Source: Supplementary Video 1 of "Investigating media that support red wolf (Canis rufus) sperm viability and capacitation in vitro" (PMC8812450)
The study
The authors collect semen from adult male red wolves by electroejaculation, wash the sperm and incubate them in five different media at 38.5°C and 5% CO2 for up to 18 h. They compare motility, acrosome status and tyrosine phosphorylation to find a medium suited to keeping sperm alive and to capacitation, the process by which sperm become able to fertilize.

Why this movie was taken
It is an example from the motility checks. Sperm from wolf #2118 were incubated for 4 h in mNCSU-23, a modified embryo culture medium. For these checks about 5 µL was placed on a glass slide under a coverslip and viewed by brightfield microscopy, with no fluorescent marker. It is a single panel without labels, clock or scale bar; magnification and frame interval are not given. The collection year is not stated, nor whether this sample received progesterone, which was added to some samples at 3 h. The paper does not identify the round objects and bright clumps in the field.

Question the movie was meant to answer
How do the sperm move after 4 h in this medium?

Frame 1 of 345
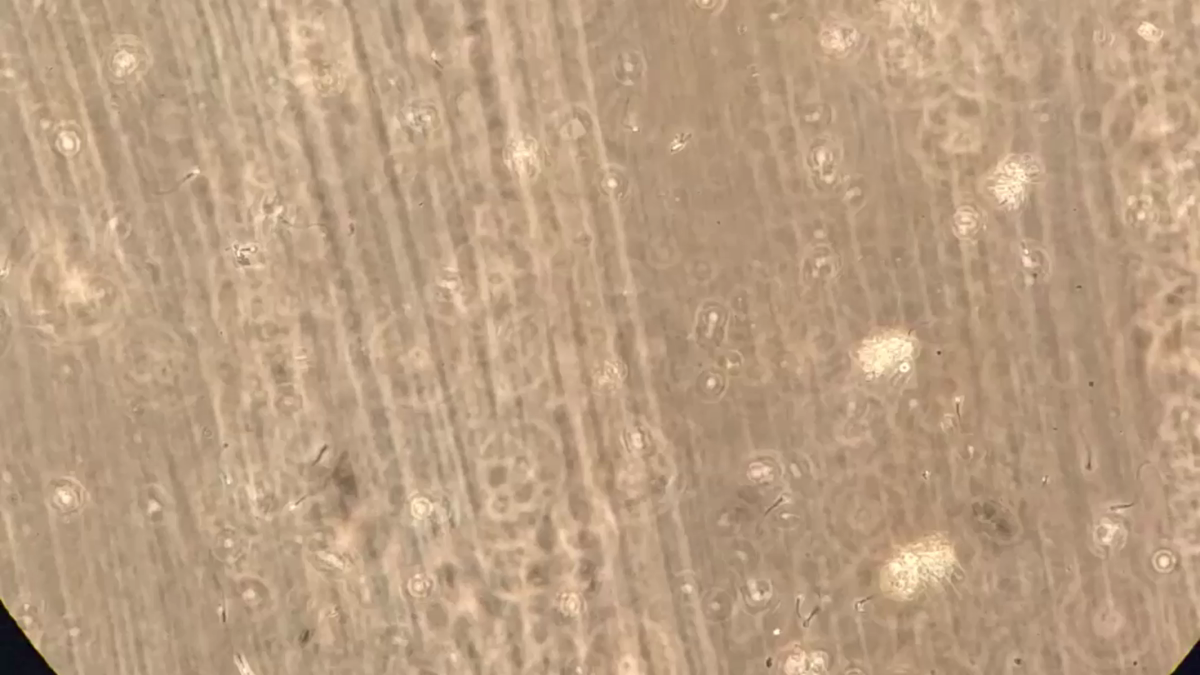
These are ejaculated red wolf sperm, washed free of seminal plasma and held for 4 h in mNCSU-23. Each cell is a compact head carrying the DNA and acrosome, a midpiece packed with mitochondria, and a long flagellum. In mammalian sperm generally, ATP-powered dynein motors slide the flagellar microtubules past one another to make the tail bend. During capacitation, bicarbonate raises cAMP and PKA activity, tyrosine phosphorylation follows, and calcium entry through CatSper can turn a shallow, progressive beat into the deep, whip-like bending of hyperactivation. The movie asks which kind of beating, if any, these sperm still sustain.

The sperm are sparse and mostly single, seen as small heads with fine, dark or bright tails. Some tails look nearly straight or gently curved, while a few cells low in the field are sharply angled or V-shaped. A sharp angle could be a beat caught mid-stroke, a fixed tail bend from osmotic or handling stress, or two overlapping cells. The grainy bright clumps, some with thread-like edges, may be agglutinated sperm or debris, and the ringed round bodies could be other semen cells, droplets or out-of-focus particles. One still cannot separate live swimmers from dead cells, so motility remains open.

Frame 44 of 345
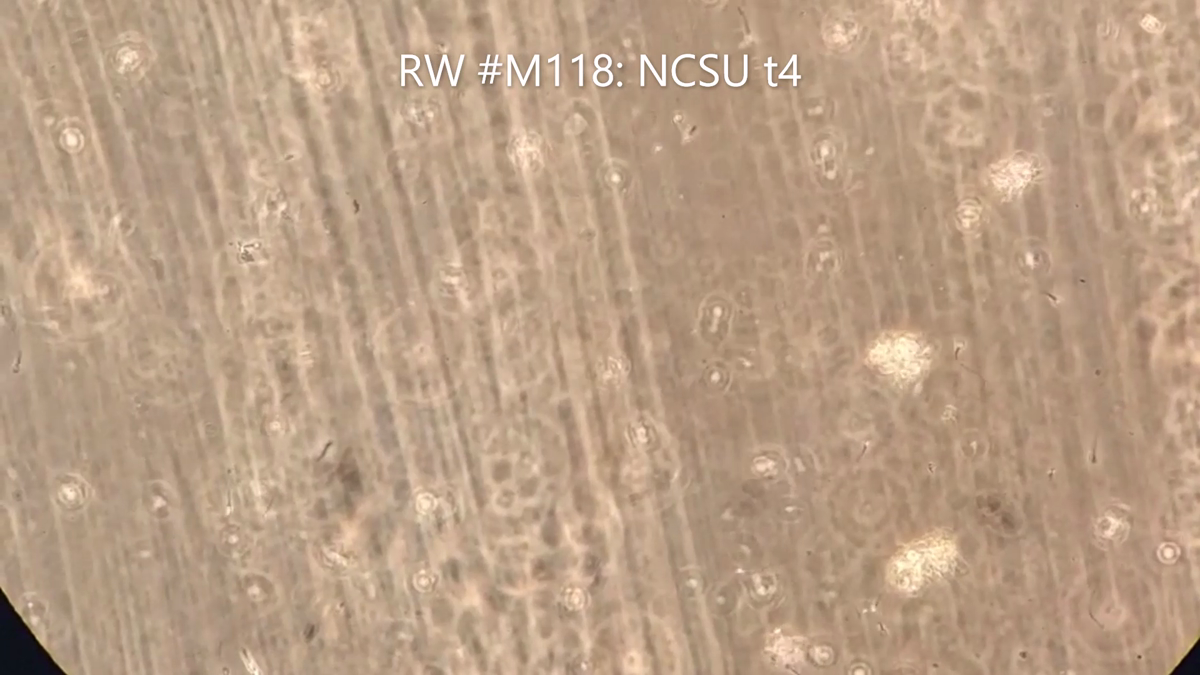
Many of these sperm are alive and swimming after 4 h, so their flagellar dynein is still being supplied with ATP and still bends the tail. One cell passes the ringed body near the right edge head first, its long tail trailing, and gains three to four visible lengths (head plus the dark front part of the tail); another leaves a ringed body higher up. The V low in the field was two separate sperm: they part and swim off in opposite directions, about two lengths each. Clumps and round bodies barely shift, so flow is not carrying them.

Swimming is uneven. The sperm beside the middle clump gains only one to two lengths, its head swinging from side to side while its tail changes curve. A straight-tailed cell to its right goes nowhere, yet its tail tips to and fro every few frames around a still head, so it is probably alive and held by the head. Near the top, a small knot of sperm turns in one place. Head swing could reflect a strong, asymmetric beat, but normal rolling or drag from the glass would look similar, so hyperactivation is not shown.

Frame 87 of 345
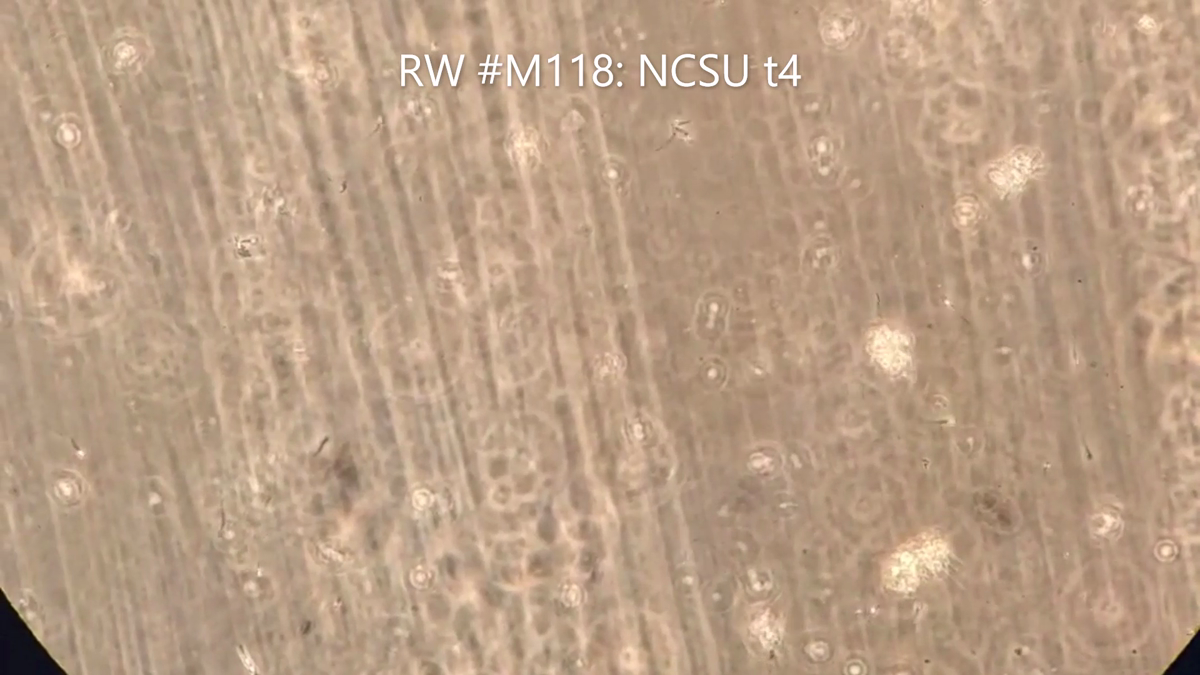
At least three behaviours now coexist in this sperm population, so motor output differs greatly between cells that share one medium. The sperm between the middle and lower clumps swims progressively: it gains about three visible lengths up and to the right along a gently bending path, with its often-bright head leading and its tail trailing. Its bends must therefore stay balanced enough to give net thrust. The sperm beside the middle clump and the one that left the upper ringed body also keep advancing, by about one and two lengths, in opposite directions.

A sperm left of the lower clump instead swings through several headings beside a small bright speck while gaining little ground. Asymmetric, possibly hyperactivated beating could do this, but so could a damaged tail or sticking to the glass. The straight-tailed cell also keeps its place, its tail still rocking around the head.

The middle clump narrows and changes outline while nearby round bodies hold still. It is probably being turned by attached or colliding sperm, which would fit a loose aggregate, though this does not prove that it is made of sperm.

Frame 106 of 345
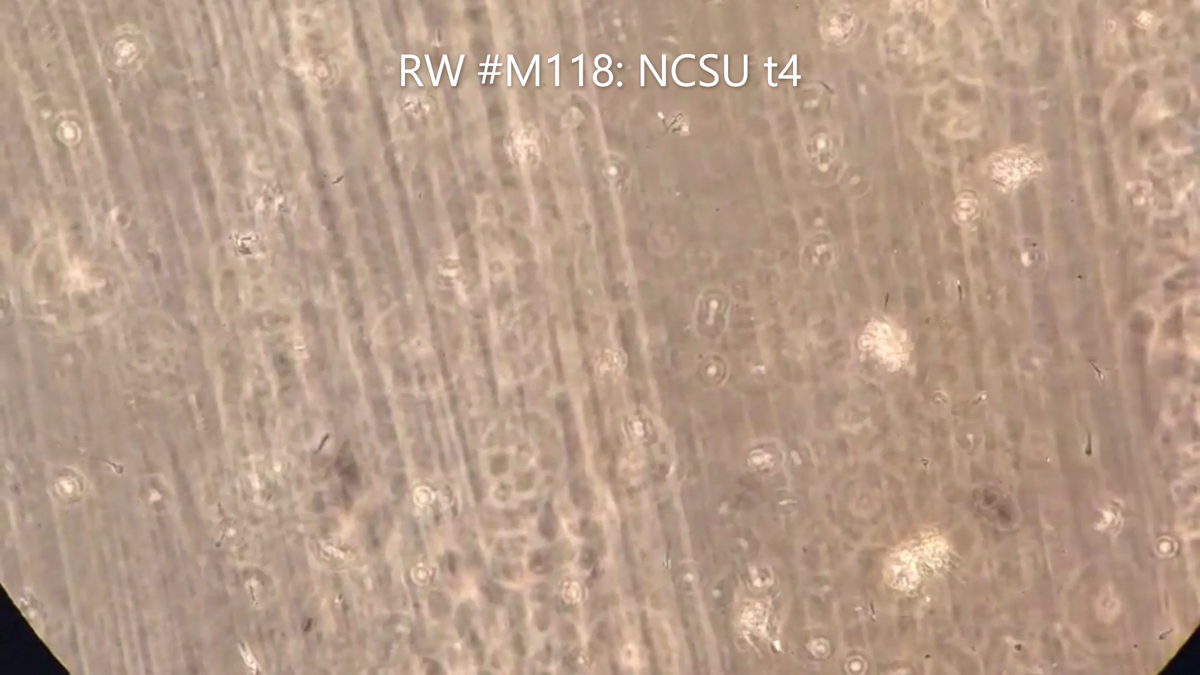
The sperm that can be followed here swing their headings widely yet still gain ground, so their dynein motors are giving slow, yawing progress. The cell just right of the middle clump tips one way, comes upright and tips back while climbing about half a visible length. The sperm below that clump turns through several headings but moves on by more than a length, at the same pace per frame as before. A third, farther right, advances about one length as it swings.

In mouse sperm, rolling around the long axis lets even an asymmetrical beat average into a straight path (PMC4354980), and that may be happening here. Deep, asymmetric bends of the hyperactivated kind could also add yaw, but the full tail waveform is not resolved.

The straight-tailed cell leans and comes back upright about every third frame around a head that stays put, with a strong curve in its tail at times. Such a regular alternation is hard to get from passive nudging, so it is most likely alive, beating and tethered by the head. The true beat may be faster than these frames can sample.

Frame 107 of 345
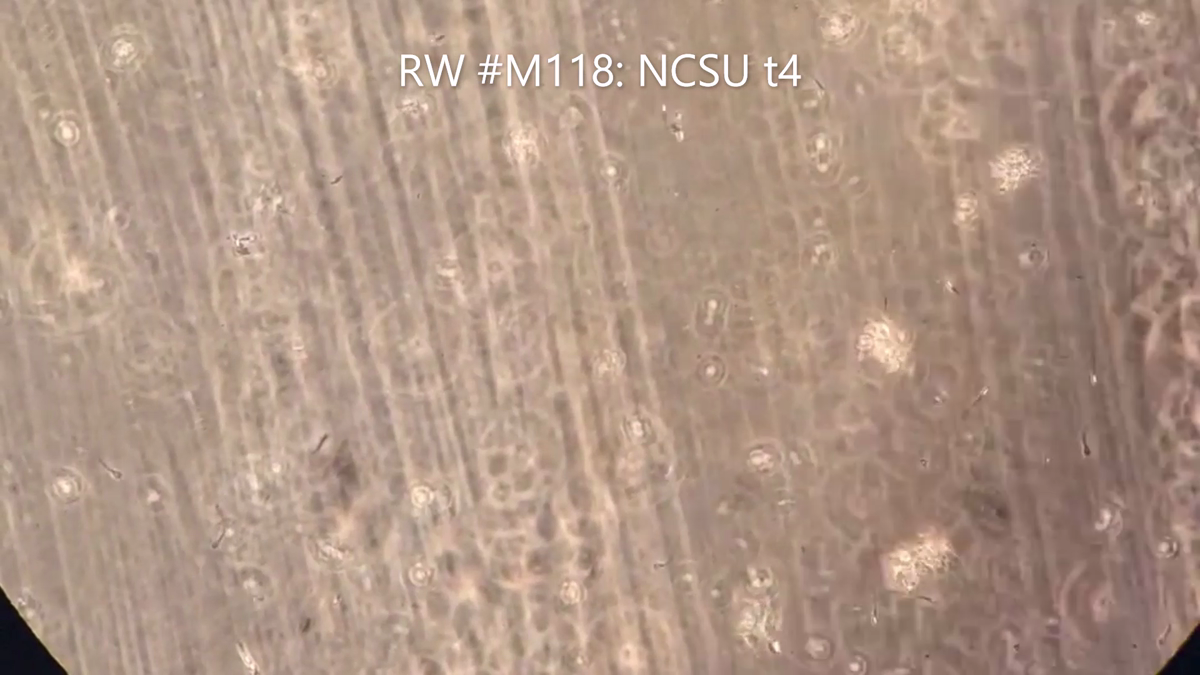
Several sperm change posture between these two consecutive frames, which fits flagella that are still beating; one frame is too short to show how much travel the beat yields. The cell right of the middle clump goes from upright to tilted, its head bright. The one farther right does the reverse, swinging from tilted to upright, while the sperm below the clump shows its tail stretched out behind its leading head. Heads that brighten may be rolling, since the flattened head of mammalian sperm can flash as it turns. However, the whole field darkens and several round bodies lose sharpness here, so a focus or video-quality change could exaggerate these differences, and they cannot be read as one measured beat.

The straight-tailed cell keeps its head in place while its tail tips sideways and curves slightly, one more swing of its tethered beat. The short sperm just above the middle clump stays put, perhaps attached to it.

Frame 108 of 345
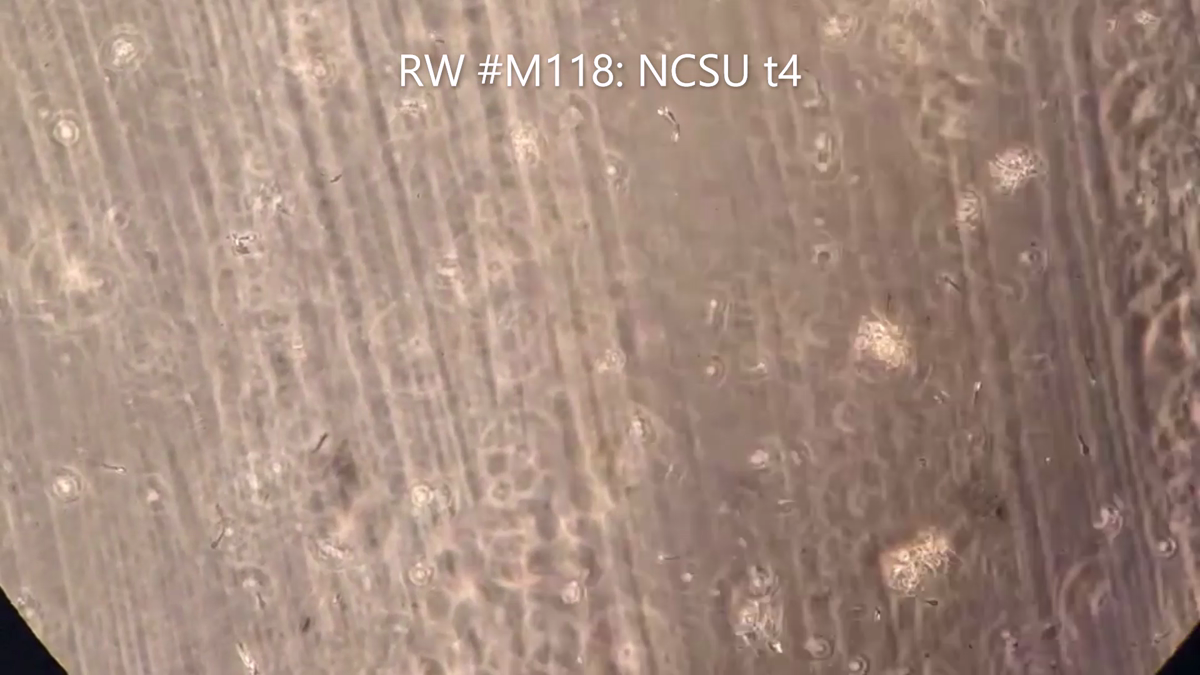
Several sperm keep swinging as they beat, and the swings are larger than any travel that a single frame could show. In the sperm below the middle clump, the tail goes from trailing obliquely to almost straight below the head. The cell farther right, upright a frame ago, leans over again. Both have been gaining ground over the preceding frames, so this back-and-forth fits yawing swimmers better than cells caught on the glass, though asymmetric beating could contribute. One frame per posture gives neither beat rate nor waveform, so hyperactivation remains unshown.

The straight-tailed cell again holds its head still as its tail leans further, as a head-tethered beating cell should. Beneath the lower clump, a sperm shifts slightly, its head now distinct. The clumps show more thread-like detail, but focus is still changing, so this is not evidence that they rearranged.

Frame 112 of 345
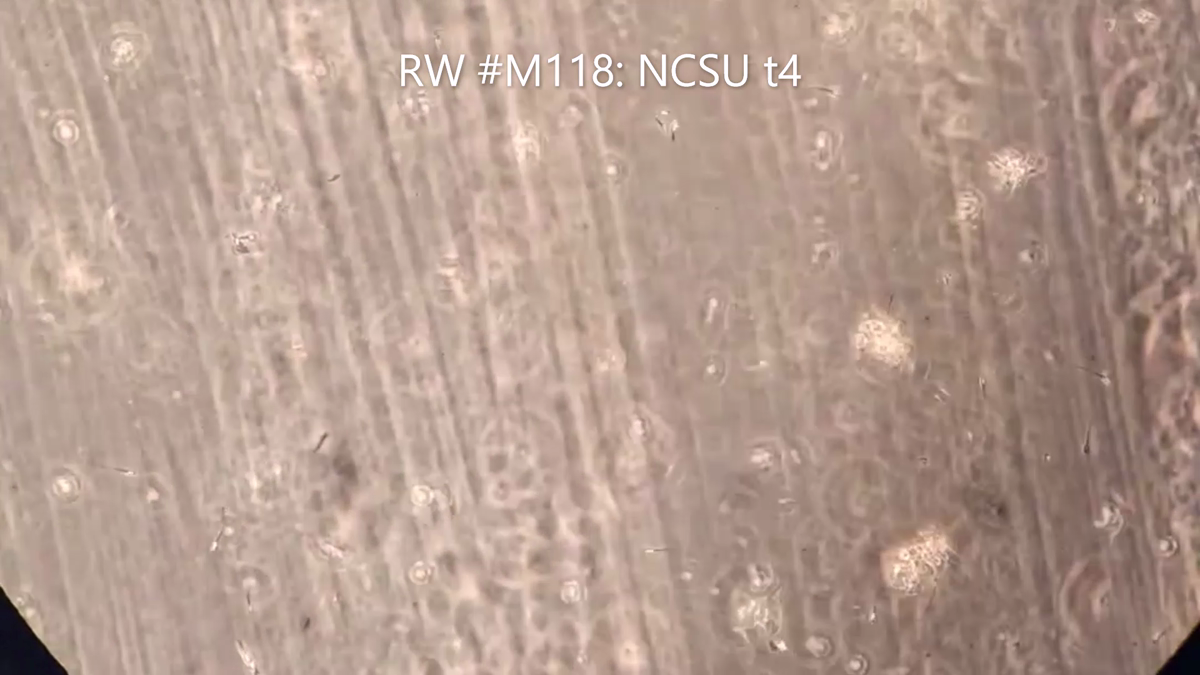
At least two of these sperm are probably rolling about their long axes as they beat, which would mean their flagella bend in three dimensions. Toward the left edge, a sperm lying between two ringed bodies has a head that goes bright, dark, then bright again while swinging and creeping forward by about a head length. A neighbour closer to the middle of the field keeps its place as its head turns from dark to bright on a different schedule. A dark, rod-like cell nearby, perhaps a dead or stuck sperm, neither moves nor flashes. This mismatch favours rolling of the flattened head over focus or brightness drift alone, although the field does brighten at the end. In mouse sperm such flashes follow each beat, but incomplete rolls also flash (PMC4354980), so full turns are not proven.

The straight-tailed cell's tail swings back to the opposite lean around its nearly fixed head, while that head stays dark. A tethered head cannot roll freely, which would explain the missing flash. Rolling may also account for some of the head swing seen earlier, so hyperactivation remains unshown.

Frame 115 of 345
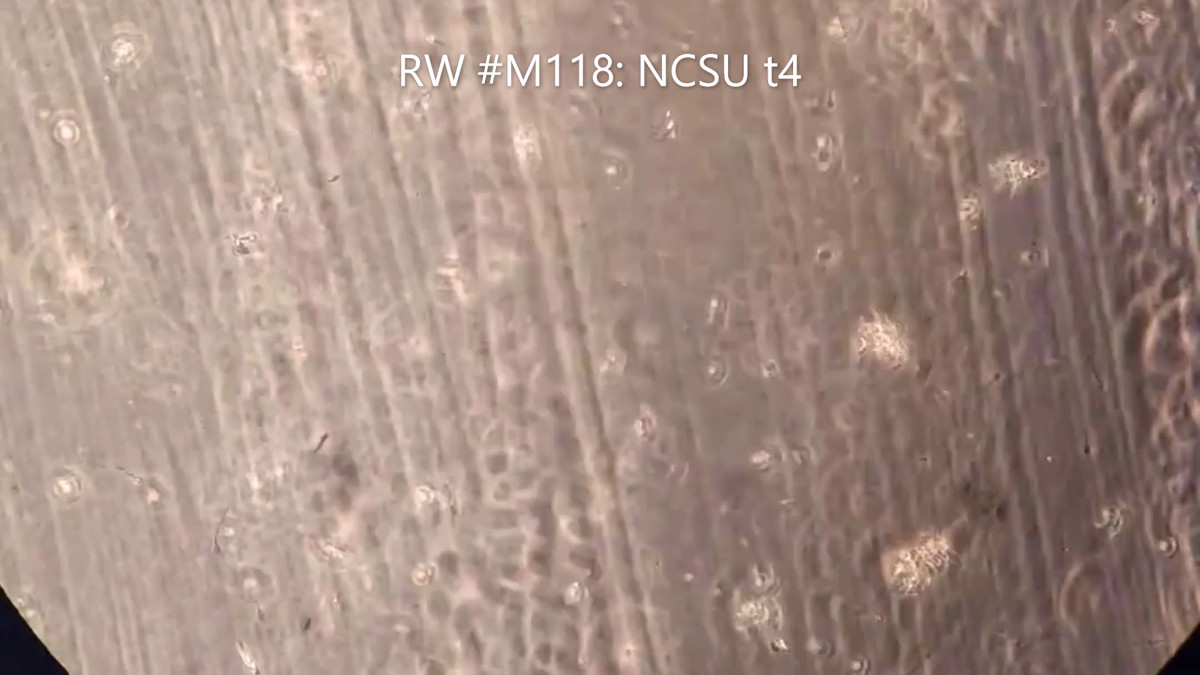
Two neighbouring sperm toward the left edge bend their flagella with different results. The neighbour beside the small ringed body goes from nearly straight with a bright head to a bowed dark arc and hardly travels, whereas the sperm between the two ringed bodies creeps on head first and reaches the edge of the next ringed body. Dynein driving a bend along the tail would explain the bow, although rolling that turns an already curved tail into view could contribute. Near the top, a small knot of two or three sperm turns at one spot, its heads and tails changing arrangement from frame to frame, more like cells stuck together than free swimmers. The rod-like cell and a short dark cell above it do not move, so they may be dead or stuck.

The straight-tailed cell and several sperm around the clumps fade where they lie, probably because focus shifts, so their loss is not evidence of escape. Cells at different depths would respond differently to such shifts, so the mismatched head flashes support rolling less strongly than I said. The middle clump now shows a thread-like fringe, compatible with attached sperm but not proof.

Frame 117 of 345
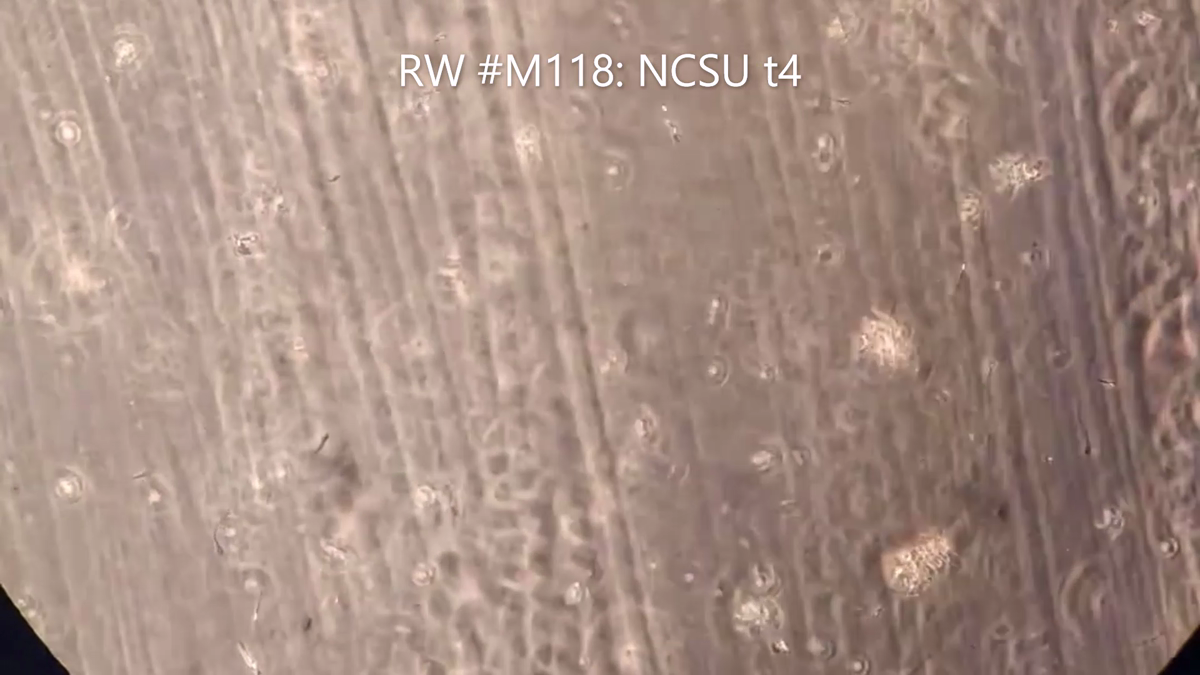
Several sperm near the right edge swing or roll within these two frames, so their flagella are probably still beating, though the interval is too short to show travel. The cell closest to the edge turns from a steep dark streak to a nearly flat one with a bright head, a large heading change for such a short interval. Between the middle and upper clumps, another sperm's head goes from dark to bright, as a rolling flattened head would. The small knot of sperm near the top also turns again.

The straight-tailed cell reappears where it had faded, its dark head unmoved and its tail now distinct. That confirms it had not swum off and fits tethering by the head, but its clearer tail could be refocusing rather than a stroke. Refocusing may also explain the sperm that appears below a ringed body toward the left. A large swing seen in two frames cannot separate hyperactivation from the ordinary yaw of a slow swimmer.

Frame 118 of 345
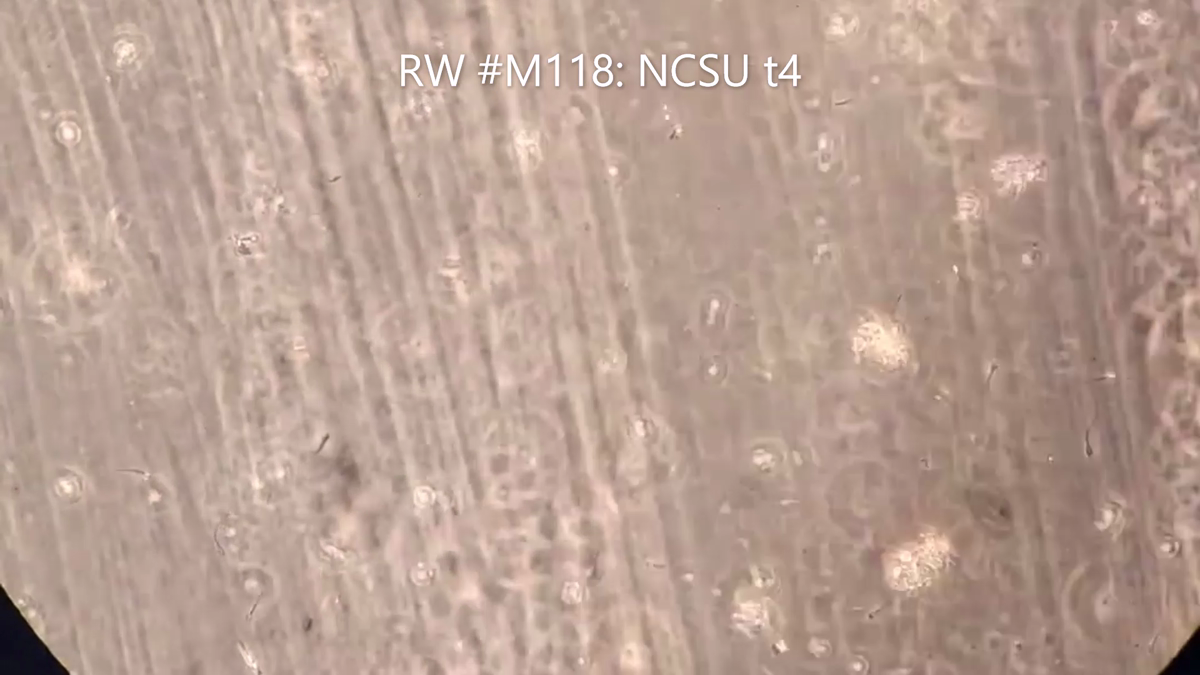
No sperm clearly travels over this single frame, and much of what changes probably reflects which cells are in focus, not new beating. Around the middle and lower clumps, several sperm sharpen into dark, slender streaks nearly together while the clumps and round bodies blur or sharpen, so they were most likely present already at a slightly different depth.

Some posture changes still fit live, beating flagella, held or free. The straight-tailed cell near the right edge now shows a longer, gently curved tail over roughly the same head position, consistent with a tethered beat, though refocusing could reveal the same curve. The sperm below a ringed body toward the left turns from bright to dark without moving, through either rolling or focus. The sperm that has been creeping toward another ringed body nearby now shows its tail stretched out behind its bright leading head, as a slow swimmer would.

The rod-like cell and the short dark cell above it stay clear and unchanged, strengthening the view that they are dead or stuck.

